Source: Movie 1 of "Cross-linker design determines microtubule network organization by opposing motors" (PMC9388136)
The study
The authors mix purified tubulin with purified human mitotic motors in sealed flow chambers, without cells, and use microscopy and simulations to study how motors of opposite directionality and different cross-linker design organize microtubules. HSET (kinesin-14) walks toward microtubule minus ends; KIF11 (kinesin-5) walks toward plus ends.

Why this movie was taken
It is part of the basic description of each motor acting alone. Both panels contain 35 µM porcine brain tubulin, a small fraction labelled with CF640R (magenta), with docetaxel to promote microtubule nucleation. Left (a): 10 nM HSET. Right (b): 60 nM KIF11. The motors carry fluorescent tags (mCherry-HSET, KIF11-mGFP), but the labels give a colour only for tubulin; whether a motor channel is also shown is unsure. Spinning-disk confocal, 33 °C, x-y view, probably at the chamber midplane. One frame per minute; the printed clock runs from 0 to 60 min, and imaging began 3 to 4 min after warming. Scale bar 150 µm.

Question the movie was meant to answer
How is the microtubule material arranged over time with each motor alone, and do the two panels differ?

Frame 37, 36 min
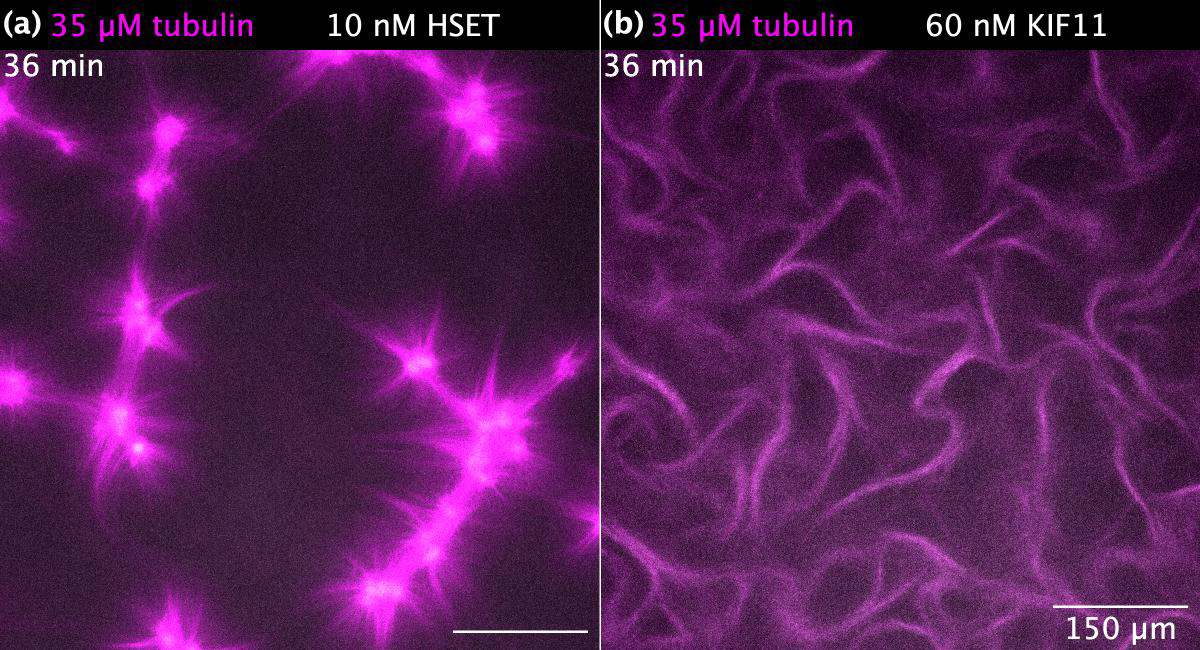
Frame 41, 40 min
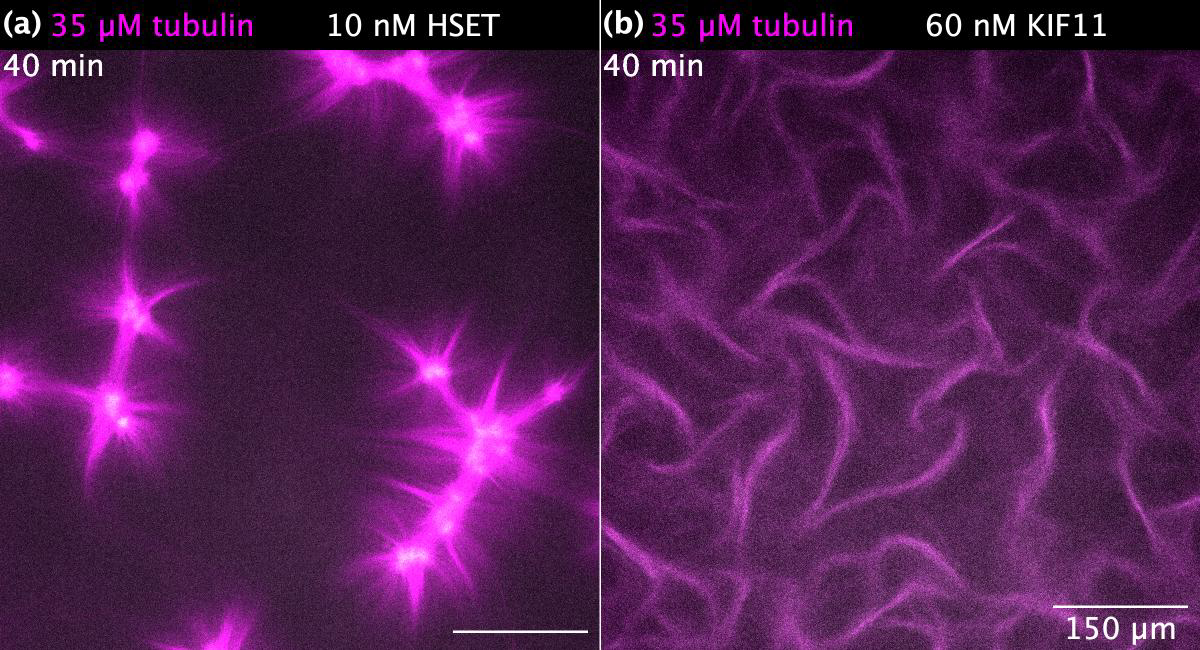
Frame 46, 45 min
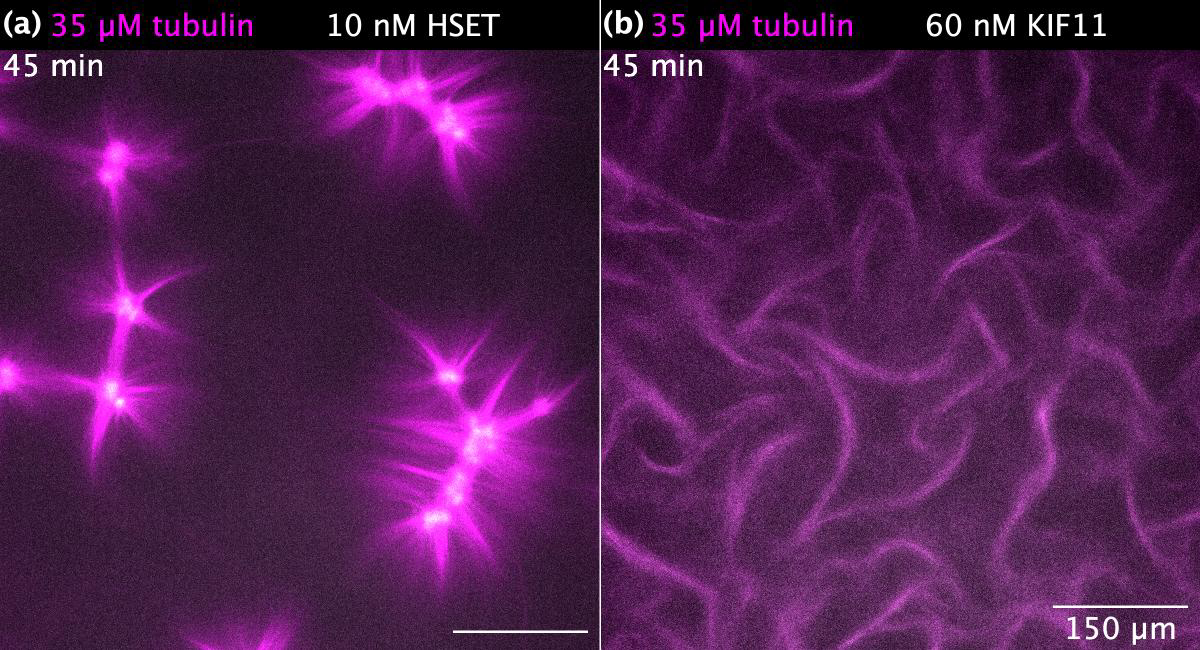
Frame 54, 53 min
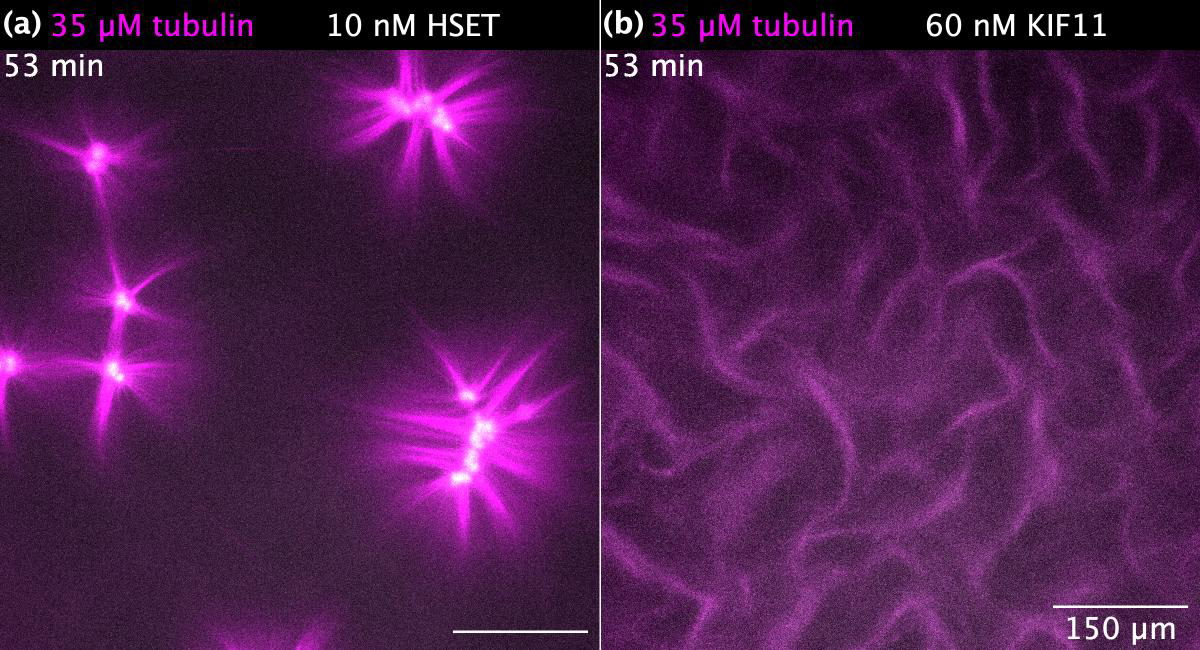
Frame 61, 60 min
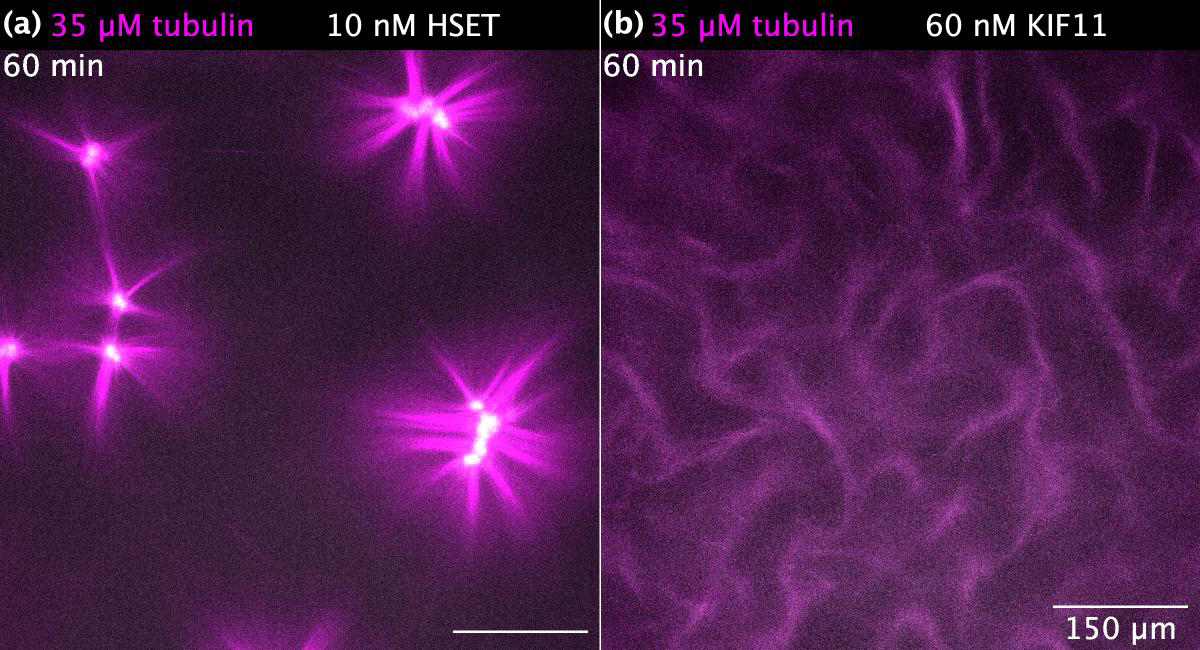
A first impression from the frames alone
HSET cord shortens by a nearly constant fraction of its length per minute, without visible stalling. Frames: the span falls from about 260 µm at 36 min to 210 (40), 160 (45), 95 (53) and 60 µm (60 min), about 5 to 7% per minute throughout. Earlier, displacements grow along the cord toward the moving end, with some nodes travelling 20 to 25 µm in a minute. Established: that is faster than HSET is generally reported to move a single filament, and contractile elements in series add their speeds. Inference: the cord contracts telescopically, with local strain rate nearly independent of length and compaction. Slowing would be expected as cores crowd, overlaps run out or ATP falls. The steady rate despite rising HSET density suggests that motor number does not limit it.

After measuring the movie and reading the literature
HSET cord contracts along its length, then slows
One branched microtubule cord pulled together by the motor HSET shortens by about 6% per minute overall, but its dense main shaft slows as it compacts while a side limb speeds up in relative terms, and linked neighbours shorten much less or hardly at all, so this is ordinary length-wide contraction rather than a fixed rate.

What could not be tested comes first. There is one cord, in one plane, with no photobleached marks and no change of motor or ATP in this condition. The cause is therefore inferred, and claims are limited to this cord.

In the HSET-only chamber a branched cord with HSET-rich nodes draws together into the largest aster. The first reader's lengths are right: 257 µm at 36 min, then 208, 160, 92 and 59 µm at 40, 45, 53 and 60 min. The path through the hub follows an exponential of 6.5% per minute to within 2.4 µm.

Contraction is spread along the main shaft. All four segments shorten in 7 of 7 windows, and closing at a single joint is excluded. The near-perfect line of velocity against position is weaker evidence than it looks: random segment rates give r around 0.96, and the data beat that at p < 0.05 in 5 of 7 windows. Segment rates differ up to 3.6-fold in one window.

The claim of a constant fraction without slowing fails inside the cord. The shaft goes from 7.6 to 7.1 to 3.9% per minute, while the star-hub limb rises from 3.8 to 7.3. The steady total is a sum of opposite trends. I first read the limb as closing at constant, motor-like speed, but other time windows contradict that, so I dropped it.

Neighbours do not share the rate. Of three links in the left cord, none keeps 5-7% per minute and one is static for its last 12 minutes. In Movie 3, with tenfold HSET but also KIF11, 0 of 3 node pairs show lasting shortening after 28-36 min.

That motor number does not limit the rate cannot be judged: summed HSET signal is flat while its peak doubles, so motors are concentrated with the material, not added.

The best reading, inferred, is distributed contraction that slows on compaction. Relaxation to a finite density may contribute and cannot be separated.

The source paper reports contraction and aster fusion and shows this field in Fig 1B and the same condition in Fig 2C; I found no rates. The principle is published: PMC10014072 found linear velocity profiles in kinesin-14 networks between asters, explained by units in series, with late slowing. PMC11383436 measured v = -αr with photobleached grids, and PMC4764591 described exponential relaxation. What is left is one longer, spontaneous human HSET example with unequal parts.

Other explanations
1. A truly constant fractional rate, independent of length and compaction. For: the path fits one exponential to 2.4 µm. Against: both parts depart from it in opposite directions; 0 of 3 neighbouring links share it. About 10%.

2. Active-gel relaxation to a finite density, without series units. For: shaft length fits an exponential with a 20-26 µm floor much better than one without (rms 2.0-2.5 against 4.3); described for extract networks. Against: the full star-to-end chord from min 36 prefers a negative floor. Compatible with the best reading and not separable from it. About 45% as contributor.

3. Tracking or geometry: integer-pixel template steps, core width, merging nodes, motion in z. For: core width inflates the late stall. Against: star and far-end intensity centroids agree with the templates within about 6 µm, and the limb and shaft trends are opposite. About 15% as the main cause of the late slowing.

4. Bridges between asters close at a constant, motor-like speed. For: star-hub limb min 36-60, line rms 2.0 against 4.5; one left link 2.5 µm/min. Against: at min 27-36 the same limb closed at 6.1 µm/min and an exponential fitted far better (rms 0.22 against 0.96); at 36-47 the models tie; at 47-60 the exponential wins (0.94 against 2.43); two other links hardly close. About 10%.

5. ATP decline. 1 mM ATP, no regeneration system in the listed mix. Against: two links speed up fractionally late. Under 10%.

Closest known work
Nearest: PMC10014072 (opened). Light-linked kinesin-14 Ncd, Kif11 and kinesin-1 pull two asters together through a quasi-one-dimensional network; speed rises linearly along it, explained by contractile units in series; slope set by motor speed (Ncd about 0.0023 per s). Aster speeds rise, peak and fall as asters near each other. Same: graded velocity, series units, kinesin-14, late slowing. Differs: engineered fly motor, rate taken from the initial ~100 s. Left as new: a spontaneous human HSET cord followed for about 25 min, with unequal parts.

PMC11383436 (opened): photobleached grid, v = -αr, α = 0.002 per s for Ncd236, scaling with motor speed. It already runs the stripe test, in another system.

PMC4764591 (opened): extract networks relax exponentially to a fixed density; dynein-driven, timescale depends on dynein activity.

PMC5007339 (opened): telescopic actomyosin contraction; strain rate rises with myosin density.

PMC6198040 (opened in passages): HSET and KIF11 networks; no contraction kinetics in those passages.

PMC6037785, PMC5615920: not opened, search openings only.

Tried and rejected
- Constant rate throughout the cord: rejected.
- No visible slowing: rejected for the shaft.
- Closing at one joint only: rejected.
- Linear velocity profile as strong proof of uniform strain: weakened by the null test.
- My own earlier idea that bridges close at constant motor-like speed: dropped after fitting other windows.
- Motor number does not limit the rate: not testable. Summed HSET signal in the cord box is flat (70-81 units, min 33-60) while the peak rises 109 to 229, so density rises without a rise in amount.
- Repeated or spliced frames: none.
- Sub-hub nodes merge late; their rates after about min 53 are not used.

